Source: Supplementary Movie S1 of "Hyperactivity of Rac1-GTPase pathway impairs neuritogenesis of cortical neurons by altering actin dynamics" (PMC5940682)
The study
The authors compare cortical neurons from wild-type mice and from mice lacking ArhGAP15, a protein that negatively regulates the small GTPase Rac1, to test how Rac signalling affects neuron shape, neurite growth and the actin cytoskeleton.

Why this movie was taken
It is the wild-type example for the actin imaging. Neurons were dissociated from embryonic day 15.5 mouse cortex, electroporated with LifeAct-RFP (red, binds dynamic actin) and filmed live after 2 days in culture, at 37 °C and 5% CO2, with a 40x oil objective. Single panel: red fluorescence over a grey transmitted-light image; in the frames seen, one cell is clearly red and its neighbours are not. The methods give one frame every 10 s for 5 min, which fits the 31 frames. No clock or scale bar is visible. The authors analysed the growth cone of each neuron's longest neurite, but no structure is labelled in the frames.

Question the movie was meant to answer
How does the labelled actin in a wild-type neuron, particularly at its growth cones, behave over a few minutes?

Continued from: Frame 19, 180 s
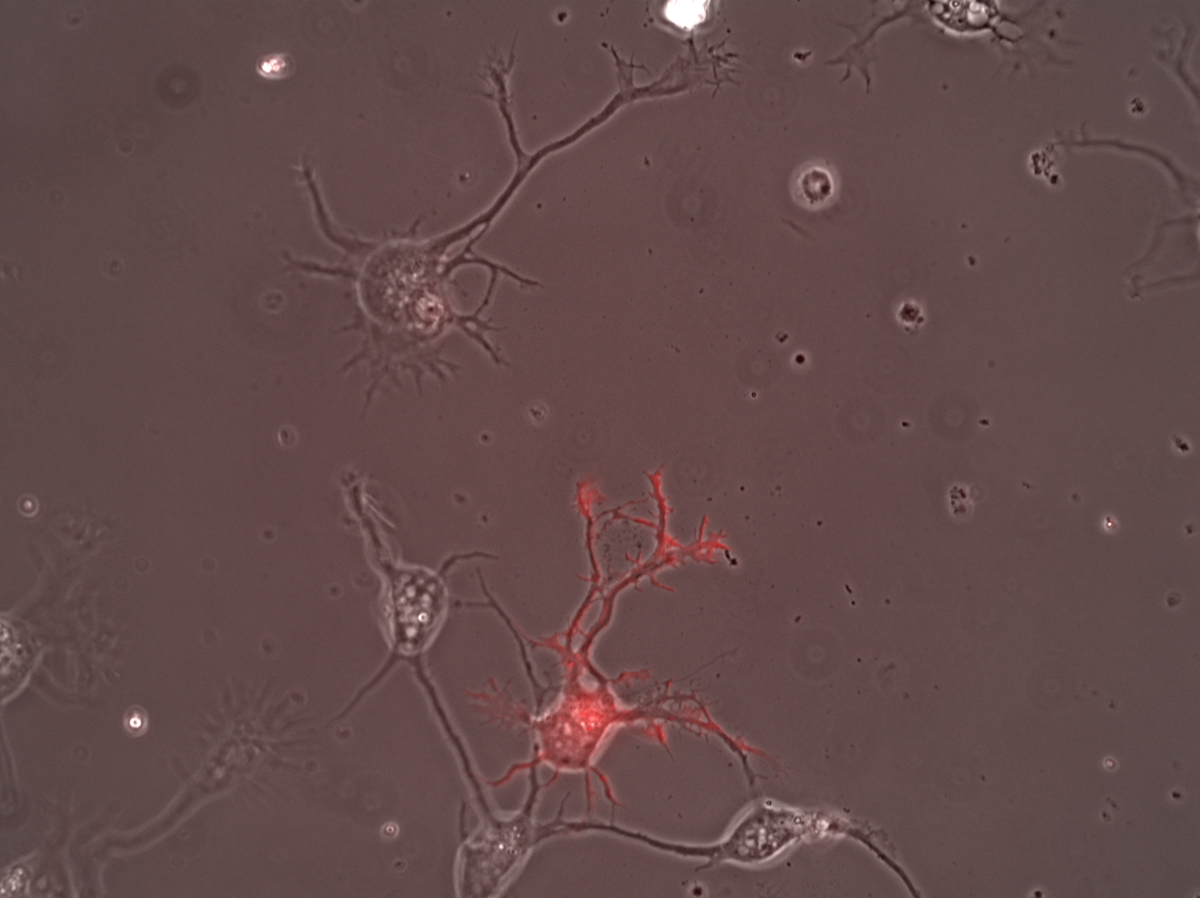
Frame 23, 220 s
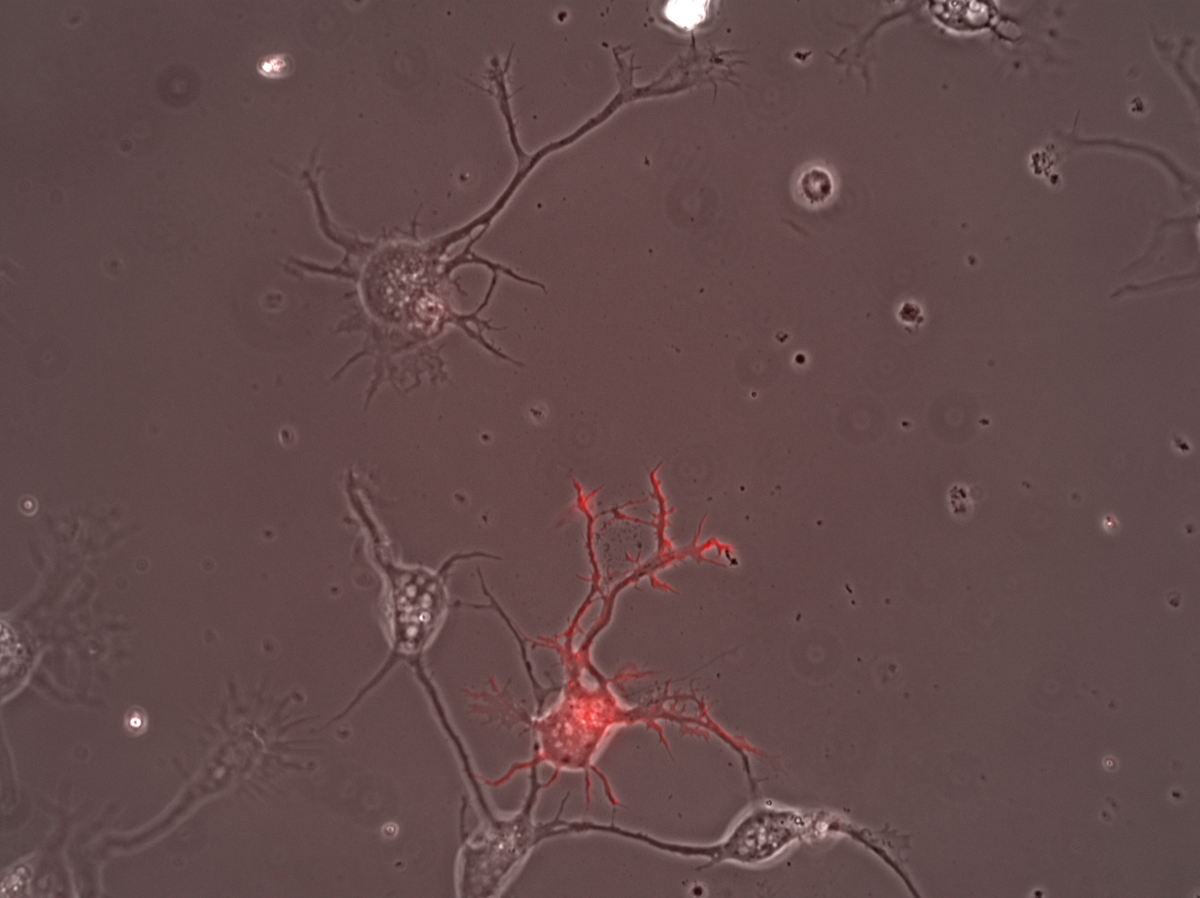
The growth cones shed most of their sheet-like actin and concentrate what remains into a few bundles. The outermost cone's star of rays narrows by 200 s. By 210 s its leading part is a single LifeAct-RFP-rich arm that arches outward, then kinks by 220 s, leaving two thin spikes behind. Loss of branched network together with bundle convergence would explain this. The bend may reflect uneven myosin pull or contact with the dark particle beside it, but the particle does not visibly move, so there is no evidence of traction.

The neighbouring tip's fork is gone by 200 s, and its end becomes one tapered spike reaching slightly farther. The third tip's tuft resolves into a sharp fork, with faint out-of-focus projections at 200 and 220 s, supporting the earlier idea that some actin lifts off the substrate.

The side spike on the outermost cone's shaft fans out again, so this site cycles repeatedly. The main shafts still hold their positions.

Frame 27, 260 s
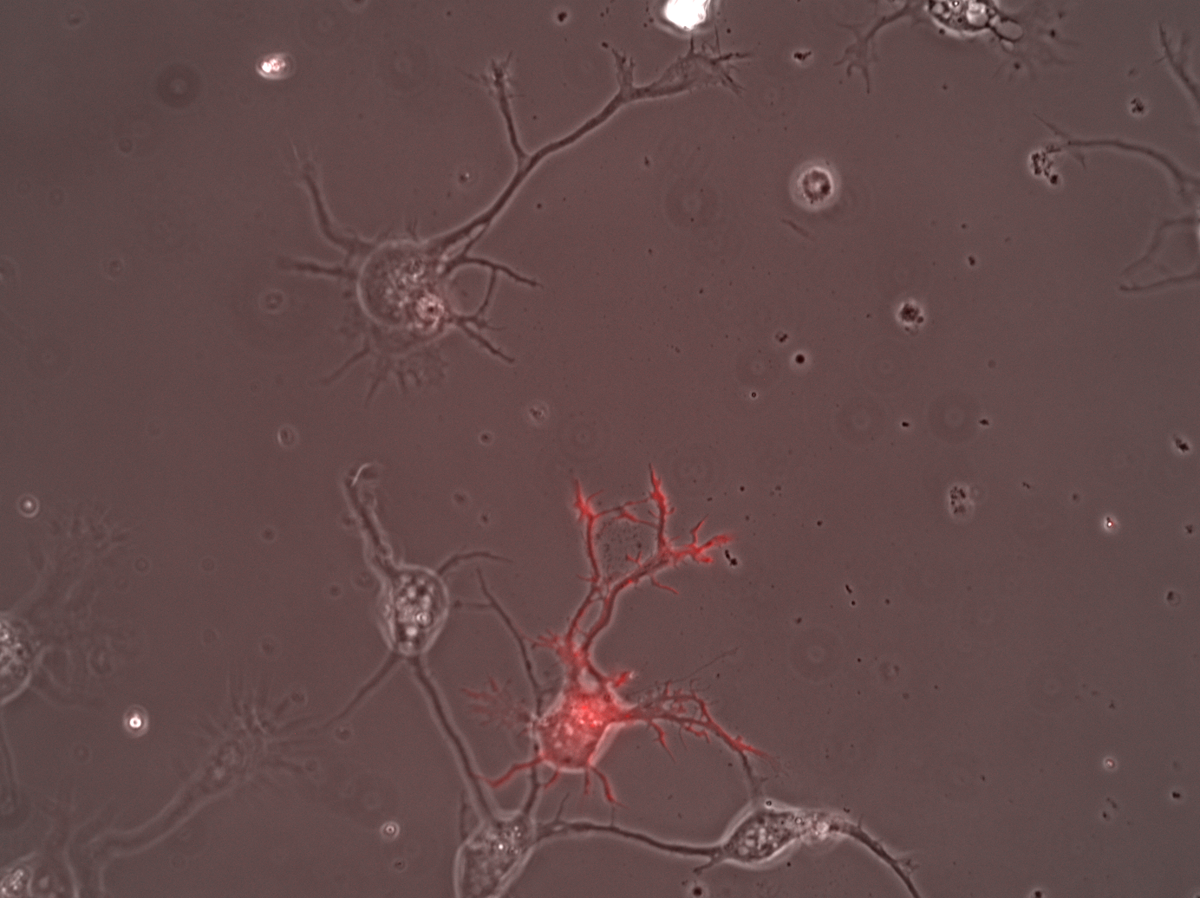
The growth cones rebuild broader, branched actin after paring down to bundles, so the narrow state at 220 s was also a passing phase. The outermost cone's kinked arm divides by 230 s, frames a small triangle at 240 s, then opens into fingers. By 260 s it has a long leading arm and a blunter second one. New assembly beside existing bundles, perhaps with bundles splaying apart, would explain this. The kink disappears while the dark particle stays put, so there is still no sign of a traction-bearing attachment to it.

The third tip gathers into a bright LifeAct-RFP star at 230 s, then spreads into a wedge with a leading spike. The neighbouring tip keeps one spike but thickens behind it and gains short side spikes. The fan on the outermost cone's shaft again shrinks to a thin spike.

Near the soma, a faint fringed process condenses into a thick, bright stub, and an unlabelled neighbour's tip curls into a phase-bright hook; both may be ruffles lifting off the substrate. The main shafts hold their positions.

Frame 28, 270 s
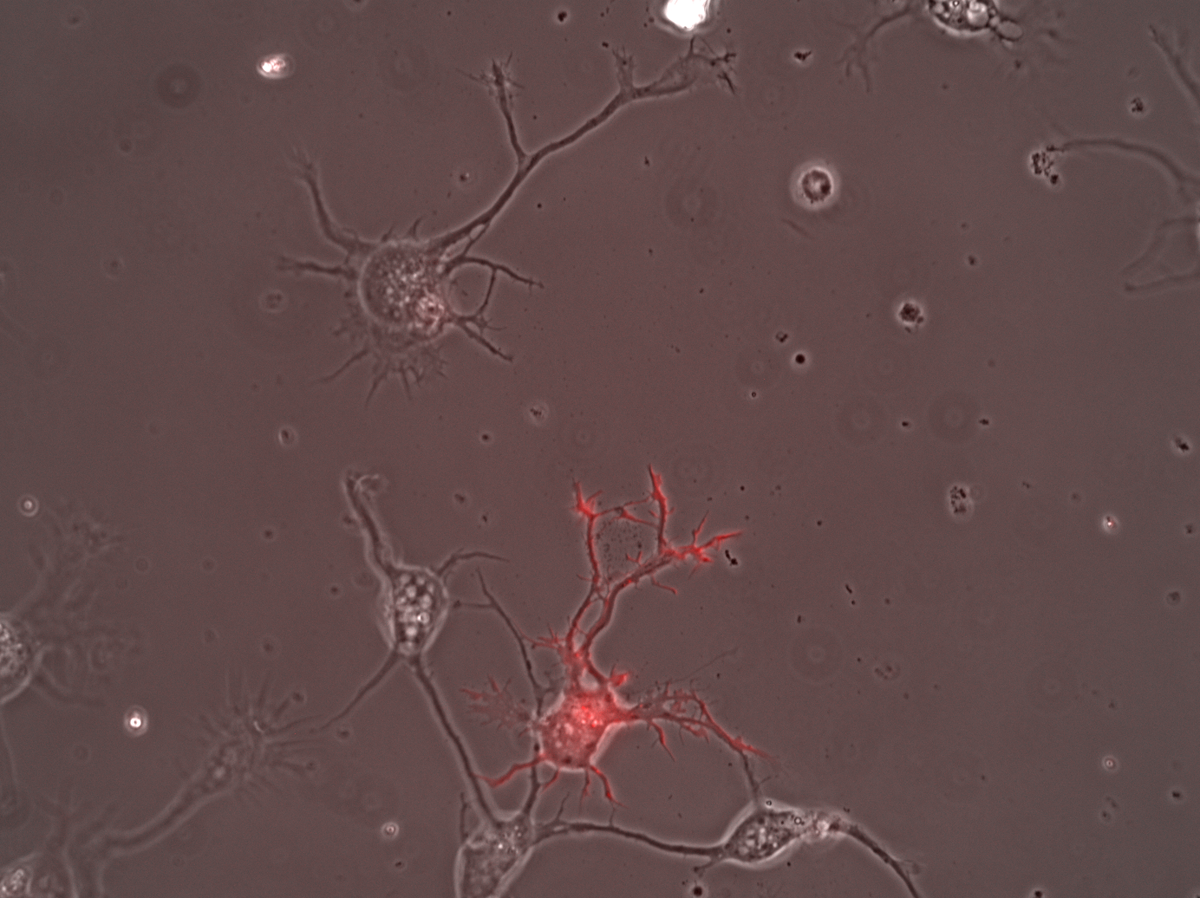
The outermost growth cone converts its blunt leading arm into a sharper, protruding one. Over 10 s the arm's fuzzy end tapers into a thin LifeAct-RFP-positive spike that reaches past its previous limit and beyond the dark particle, which stays put. Bundled filaments elongating at their tips probably drive this, although narrowing of a small veil around the bundle could add to it. The cone's second arm goes from blunt to short, fine points, with a fine spike below it, and its bent side spike straightens and lengthens slightly, so several bundles protrude together as sheet-like actin is lost.

The other two tips change less: the neighbouring tip keeps its spike, and the third keeps its wedge while its leading spike shortens and dims.

The stub near the soma becomes a rounded tuft with only a faint bright end, and the unlabelled neighbour's hook keeps its curl but dims. Such short-lived brightness fits ruffles that lift and settle. The main shafts remain in place.

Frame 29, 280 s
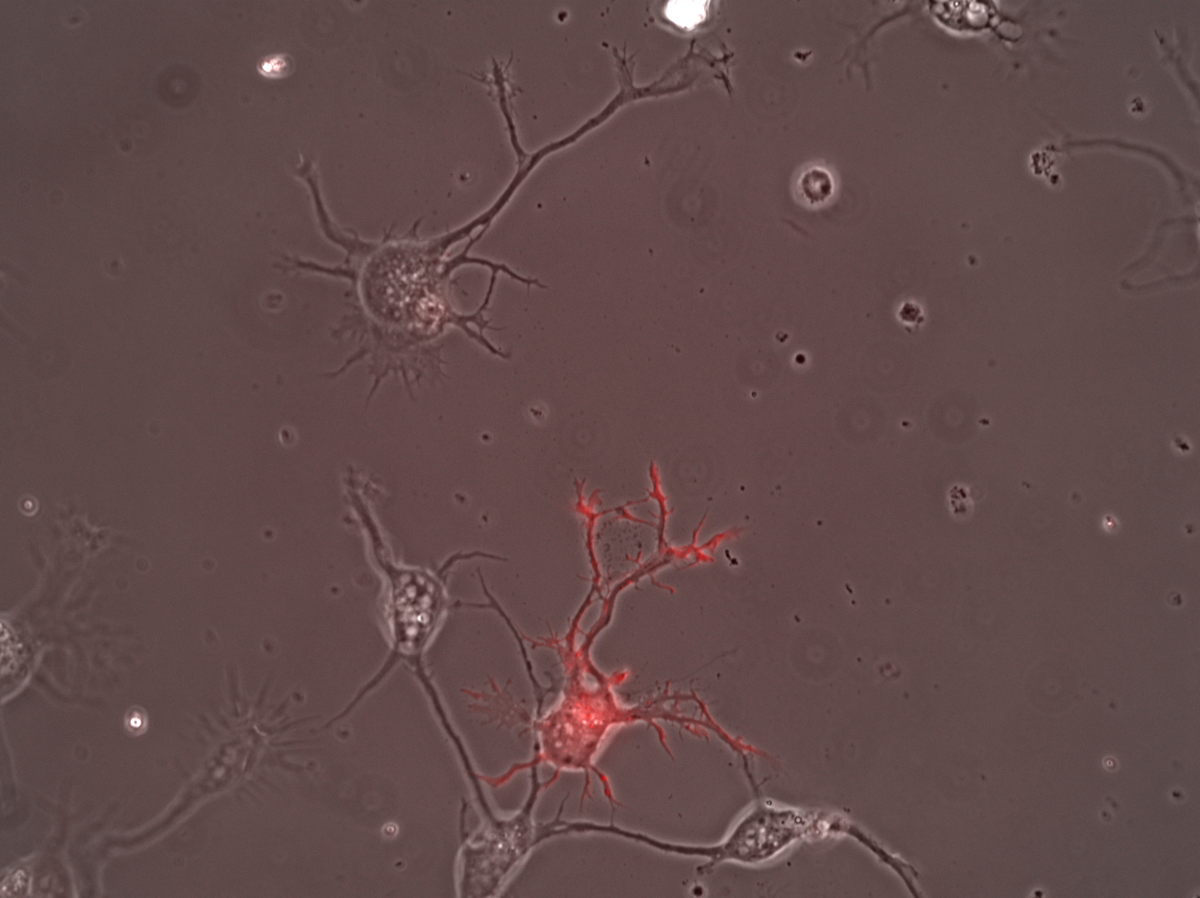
The outermost growth cone starts putting sheet-like actin back around the bundle it has just extended. Its sharp leading spike becomes a broader arm with a frayed, faint end that reaches about as far as before, so the spike's advance has paused while the arm widens. Branched assembly along the bundle could explain this, as could the bundle splaying; the soft edge may also be a veil lifting out of focus. The second arm's fine points merge into a short LifeAct-RFP-rich wedge. The fine spike beneath it is replaced by a strand lying back along the shaft, framing a small gap; the spike may have pivoted rearward, or a new bundle may have formed.

The other tips also broaden: the neighbouring tip's tapered end becomes a blunt, actin-filled club, slightly farther out, while the third tip's side spike widens into a hazy flap and its leading spike forks. The stub near the soma lengthens slightly. The unlabelled neighbour's hook opens into a frayed fringe, consistent with a ruffle settling. This brief agreement among tips may be chance, given their earlier asynchrony. The main shafts remain in place.

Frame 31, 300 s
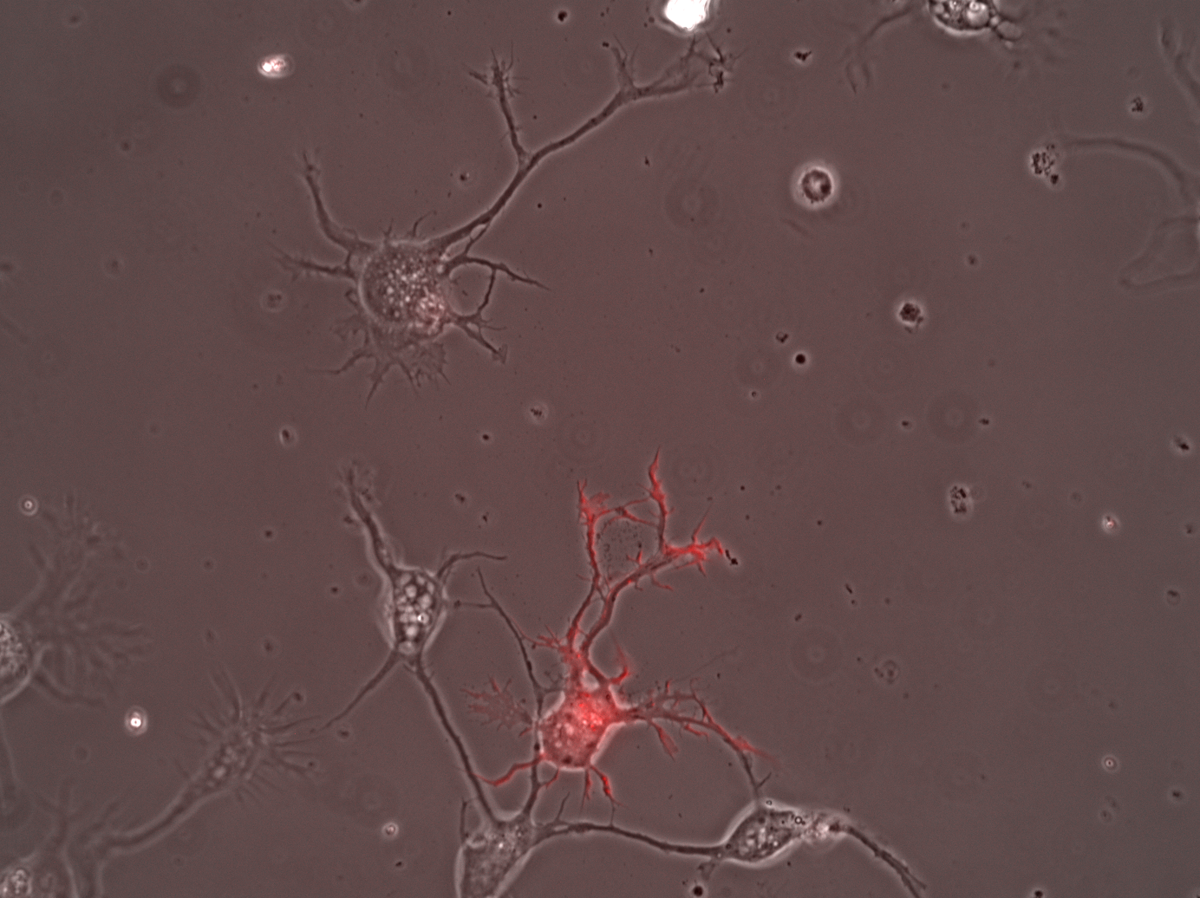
The growth cones end the movie still out of step, so their shared broadening at 280 s was brief and probably chance. The outermost cone withdraws its leading edge: the frayed arm bends by 290 s and by 300 s is a shorter, LifeAct-RFP-rich hook ending beside the dark particle. Loss of the veil and uneven rearward pull could bend the bundle, or it may have caught on the particle, which stays put. The second arm's wedge sharpens into a spike.

The neighbouring tip does the opposite, its club tapering into a long spike well past its previous limit, as expected from bundle elongation. The third tip keeps an upright spike beside a fringed flap. Near the soma, the stub splays by 290 s, then becomes a slender, curved arm with a faint end.

Over five minutes, actin at the tips is repeatedly rebuilt within 10–40 s while the main shafts stay in place: exploration without clear net outgrowth. The lasting changes are smaller. The outermost cone's distal shaft has gained actin, and slender processes under the soma have withdrawn from an unlabelled neurite, one leaving a thin, LifeAct-poor thread. Whether ArhGAP15 sets this tempo requires the mutant comparison.

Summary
This wild-type cortical neuron explores through growth cones whose actin is constantly rebuilt while the main neurites behind stay in place. In growth cones generally, Rac1 drives branched, Arp2/3-dependent veils, other factors elongate filopodial bundles, and myosin II pulls filaments rearward; ArhGAP15 restrains Rac1. None of these proteins is imaged here.

The outermost cone opened from a knot into a star by 30 s and a broad fan at 70–80 s, then split into rays at 90–100 s. It compacted by 140 s, re-spread by 180 s, narrowed to one arm at 210–220 s, rebuilt fingers by 260 s and ended as a bent hook at 300 s. The neighbouring process sent its brightest actin from tip to base in the first 70 s, extended paired spikes at 100 s that later shrank, and finished with a long spike. The third tip alternated between fan, wedge and fork. The spread areas of the three tips were nearly uncorrelated, which suggests local control in each cone. Slender processes under the soma withdrew.

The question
In this neuron, growth-cone actin is highly dynamic: veils and spikes replace one another within 10–40 s, with asynchronous protrusion and withdrawal and no clear net elongation of the main neurites. The outermost cone's spread area peaks near 80–100, 180 and 270 s, so it cycles about every 90 s. Lamellipodia of sensory-neuron growth cones have a similar period, 87 s, which lengthens to 130 s when Rac1 is inhibited (PMC4713067). The fan at 80 s, the compact wedge at 140 s, the fingers at 260 s and the hook with the neighbour's long spike at 300 s show the behaviour best.

The mechanism is answered only partly. From 100 to 140 s the outermost cone lost a quarter of its area but kept its total LifeAct-RFP, so compaction explains that brightening. Elsewhere, 10 s sampling cannot separate polymerisation from rearward flow, bundle convergence or lifting off the substrate. One cell, without quantified mutant comparison, cannot show whether ArhGAP15 sets the tempo.

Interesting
First, one site on the outermost cone's shaft repeatedly switches between spike and fan: fan at 140 s, spike at 180 s, fan near 220 s, spike at 260 s. It may be a persistent Rac or Arp2/3 hotspot, perhaps a future branch point. The cycling is clear, the cause a guess. A Rac1 FRET sensor, Arp2/3 inhibition with CK-666 and hours of filming would test it.

Second, actin in the neighbouring process shifts from tip to base over 0–70 s. A strand then links that base to the outermost cone by 80 s, thickens, and by 200 s merges into an actin web on the distal shaft, where LifeAct-RFP roughly triples, while the bridge between the other two processes thins. The shifts are clear and are not bleaching, since the cell's total signal is steady. Whether filaments travel or assemble anew is not known, nor whether the bridge is contractile. Photoactivatable actin, myosin II imaging, blebbistatin or laser cutting would help.

Third, the outermost cone repeatedly reaches the dark particle: close to it at 0 s, at its edge from 150 to 190 s, touching it at 210–230 s and again as a bent hook at 290–300 s. Adhesion is possible but weakly supported, because the particle never moves. Coated beads in an optical trap, with three-dimensional imaging, could distinguish adhesion from chance overlap.

